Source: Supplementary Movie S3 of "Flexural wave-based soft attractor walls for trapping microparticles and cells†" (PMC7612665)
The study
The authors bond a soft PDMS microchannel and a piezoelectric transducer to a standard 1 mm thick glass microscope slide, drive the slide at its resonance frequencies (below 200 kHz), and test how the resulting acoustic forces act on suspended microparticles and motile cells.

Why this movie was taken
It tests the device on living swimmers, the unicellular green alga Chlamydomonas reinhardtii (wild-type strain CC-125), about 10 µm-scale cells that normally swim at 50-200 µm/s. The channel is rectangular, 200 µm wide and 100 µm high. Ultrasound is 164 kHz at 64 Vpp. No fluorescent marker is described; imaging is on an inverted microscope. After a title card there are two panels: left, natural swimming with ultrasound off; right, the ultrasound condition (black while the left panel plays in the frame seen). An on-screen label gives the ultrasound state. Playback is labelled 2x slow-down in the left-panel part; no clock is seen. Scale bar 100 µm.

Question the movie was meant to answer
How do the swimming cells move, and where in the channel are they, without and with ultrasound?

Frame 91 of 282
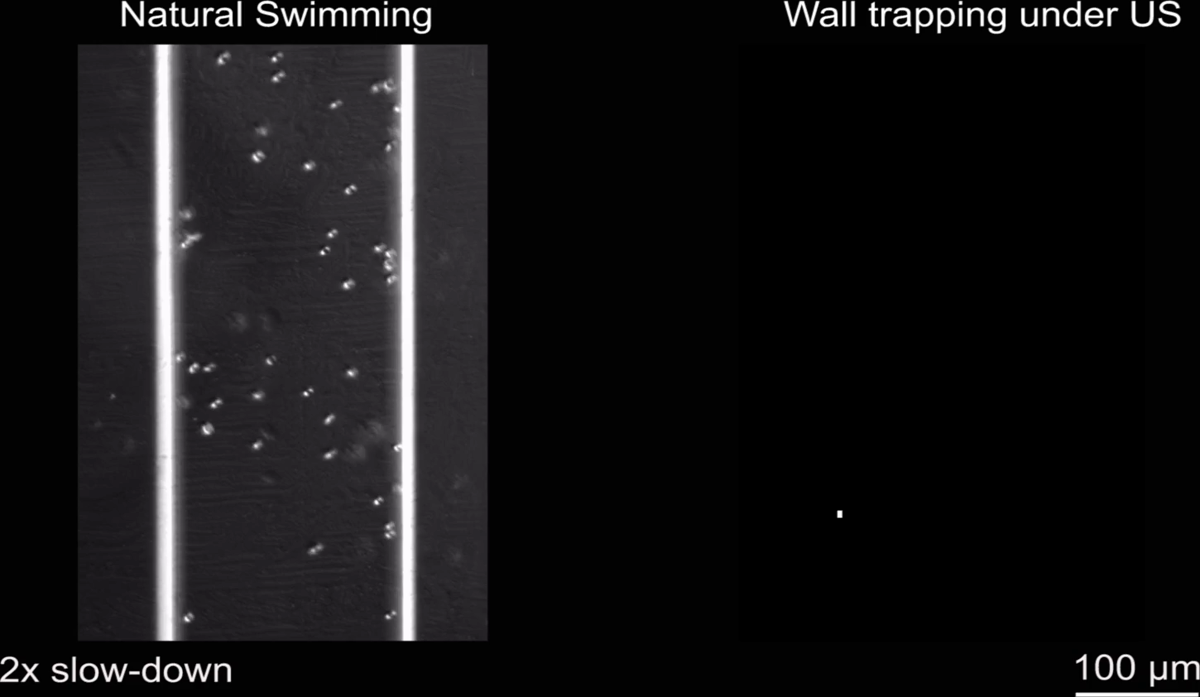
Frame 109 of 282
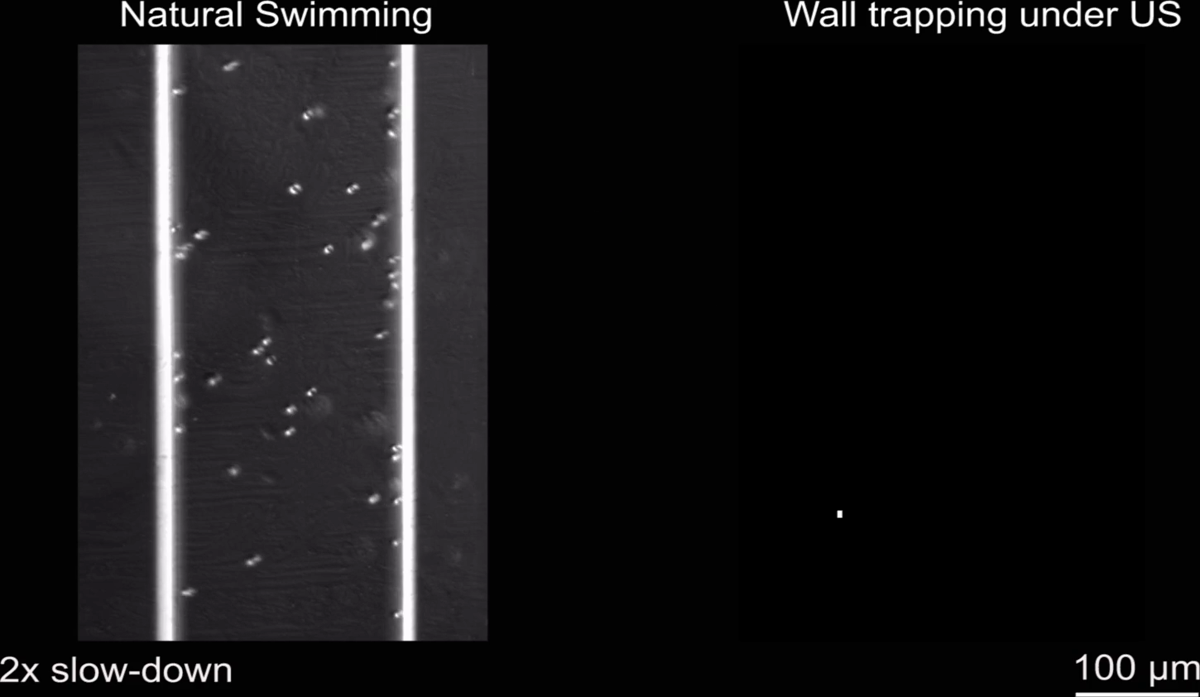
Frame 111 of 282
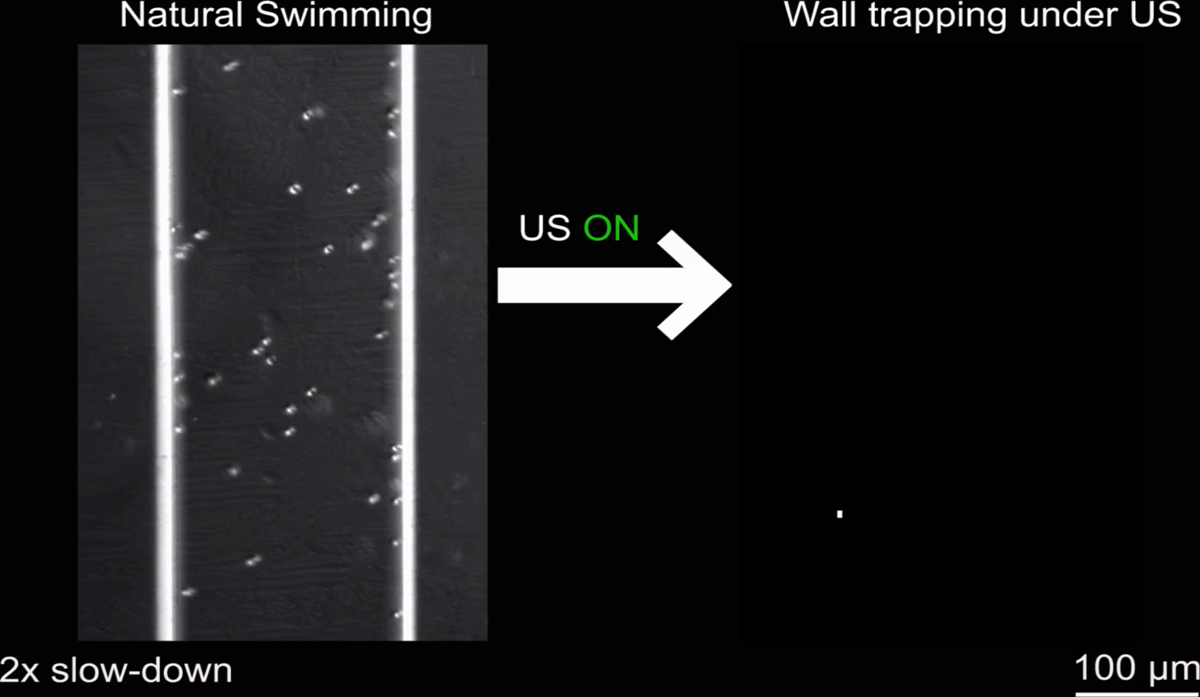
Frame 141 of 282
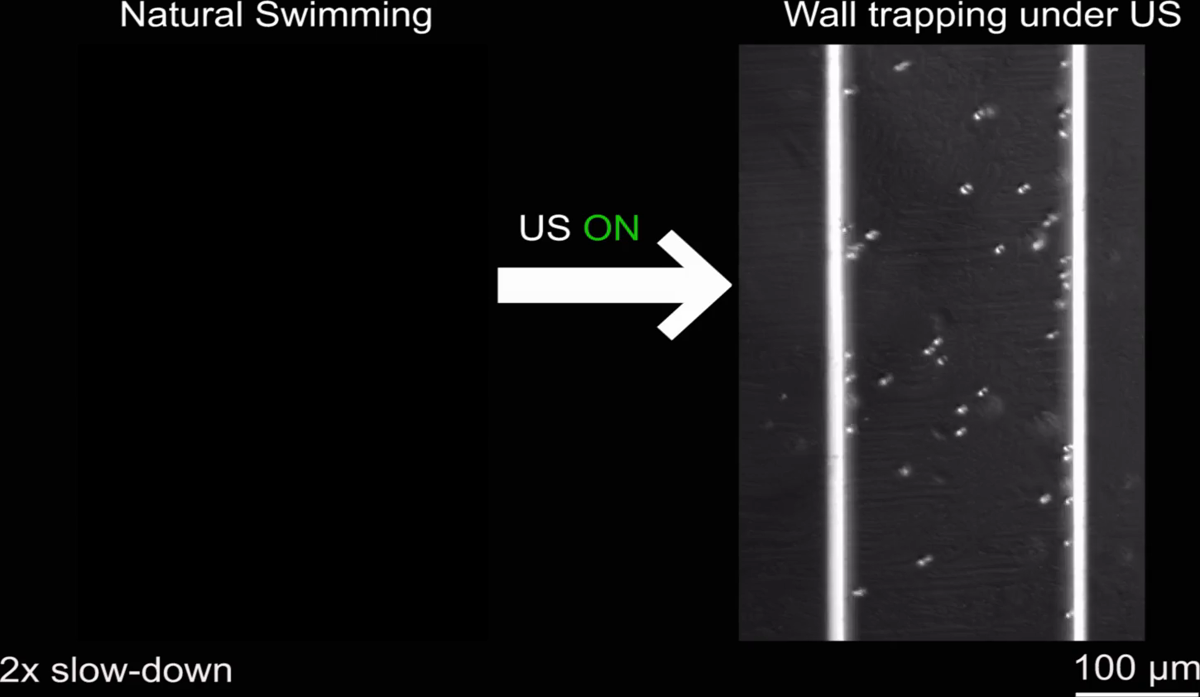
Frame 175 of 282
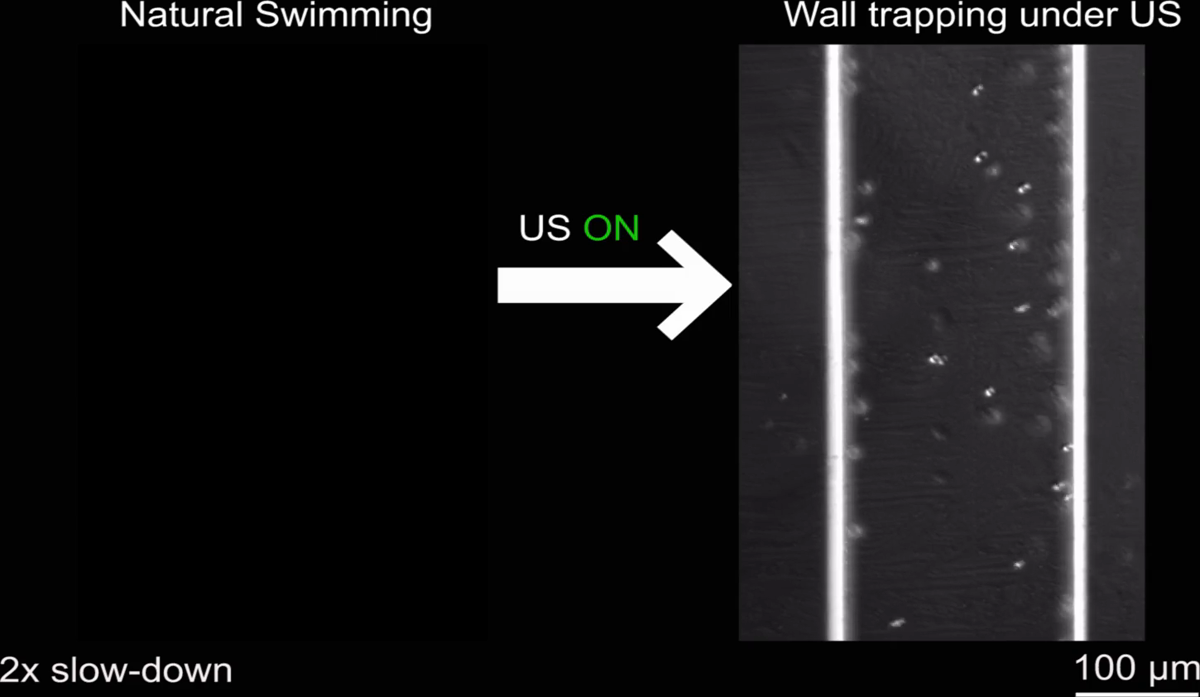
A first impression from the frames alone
Cells on opposite sides step outward together, then the whole wall rows lose focus. Seen: near-wall cells on both sides shift toward their nearest wall in one image step, farther than earlier swimming steps, while the panel is still labelled natural swimming. By 145-153 the wall rows blur while mid-channel cells stay sharp, so the cells change height after reaching the wall. Inference: capture has two stages, a fast lateral pull then a vertical move into a corner or streaming roll. The sound wavelength in water (about 9 mm) is far larger than the channel, so a simple standing wave across the fluid does not explain this. The height shift is not stated in the background.

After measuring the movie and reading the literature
Ultrasound-trapped algae lose focus at the side walls
When the ultrasound comes on, 24 of 27 tracked algae lying 5-45 µm from a side wall jump towards it in one image step, and both wall rows then blur while mid-channel cells stay sharp, which most likely means that the trapped cells move up or down.

No test available here measures height directly. There is no z-stack, side view or recorded trigger, and one check, the voltage comparison in S4, came out opposite to what the eye suggests.

What is seen is firm. In one image change, 107 to 109, 24 of 27 tracked cells lying 5-45 µm from a wall moved outward, by a median of 6.6 µm, against zero in the eight intervals before. The right side was clearer (17 of 18) than the left (7 of 9). Mid-channel cells moved their usual 4 µm, so no image is missing there. The panel still says natural swimming because the arrow is drawn one image later and the picture is then frozen until 141. That the drive was already on is inferred.

Blur follows. The right-wall strip was still sharp at 109-141 and fell from 0.73 to 0.25 by 151; the left fell from 0.41 to about 0.23. Mid-channel cells and static texture did not lose sharpness, so the microscope did not drift. Limits: the measure is per strip, not per cell; the left strip was unsteady before onset; the right strip partly recovered after 159.

Other movies mostly agree, on small counts. In S5, two cells drawn to the wall became broad rings, and the one followed past switch-off sharpened and swam away. In S1, beads at one wall of the 750 µm channel arrived sharp and then halved in contrast, 163 to 82, while interior beads stayed near 160. So swimming is not required for such blur. But the other S1 channels, including the 200 µm one, do not clearly show it. In S2, beads blur in three of four round channels.

The likely cause is the combined radiation and streaming field: the authors simulate outward flow turning up the side walls for 10 µm particles. Which force dominates, and whether cells rise or sink, is untested. One path bending at the wall fits as well as two stages; in S5 blur starts slightly before contact. The wavelength puzzle is answered in the paper.

The paper states the lateral capture, describes climbing beads in round channels, and labels 'out of focus' algae tracks in Fig. 6b. I found no statement that trapped algae in the rectangular channel change height after reaching the wall. The nearest other paper opened, PMC7143328, shows vertical motion towards a soft cover and corners in a different device. What remains new is small: the measured order of events for algae and one reversal. It is a useful caution for top-view trapping scores, of modest interest.

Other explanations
1. Focus drift or slide movement: against, mid cells and static texture stay sharp; S1 interior beads stay at 158-162 contrast while wall beads fall 163 to 82. 0.02.
2. Skipped images making the step: against, mid-channel displacement unchanged. A skip probably does occur at 175->177. 0.03.
3. Spontaneous behaviour with the drive off: against, no such step in 8 earlier intervals or in the off clip; no recorded trigger, so drive-on at 109 is inferred. 0.03.
4. Cells swim vertically at the wall: beads do it passively at one S1 wall and in S2, but deflagellated cells were not tested. As sole cause 0.07.
5. Rotation smear of trapped cells (rotation reported at 80 Vpp): against, S5 shows concentric rings (2 cells). As sole cause 0.05.
6. Wall glare or cell turnover in the strip: right-wall cells were still sharp at 109-141 after reaching it, against glare; left dip at 109 and the lack of per-cell focus tracks leave some room. 0.06.

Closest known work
PMC7612665 (source, opened): nearest. Same: lateral capture, simulated vertical rolls, climbing beads in round channels, 'out of focus' algae tracks. Left as new: only the order (sideways, then blur) measured for wall-trapped algae in a rectangular channel, and refocusing after switch-off in one followed cell.
PMC7143328 (opened at passages on corners and streaming): nearest other paper. Same: soft PDMS cover, vertical-section motion with large particles partly driven to cover and top corners, corner vortices. Differs: aluminium base, about 2 MHz, no swimmers, no sidewall capture from above.
PMC4792924 and PMC7089712: abstracts' openings only, not opened; acoustic confinement of swimmers, and 3D particle motion over a vibrating plate.

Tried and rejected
First tracking run was dominated by static wall glare; redone with background subtraction. The S4 sharpness ratio ran against the visual impression (64 Vpp higher than 40 Vpp), so S4 is not used as support. No speeds in µm/s, since the file frame rate is unknown. The reader's point that long wavelength leaves trapping unexplained is rejected: the paper explains it. Five literature searches found no paper on Chlamydomonas changing height at an acoustic wall; they cover only openly licensed titles and abstracts.

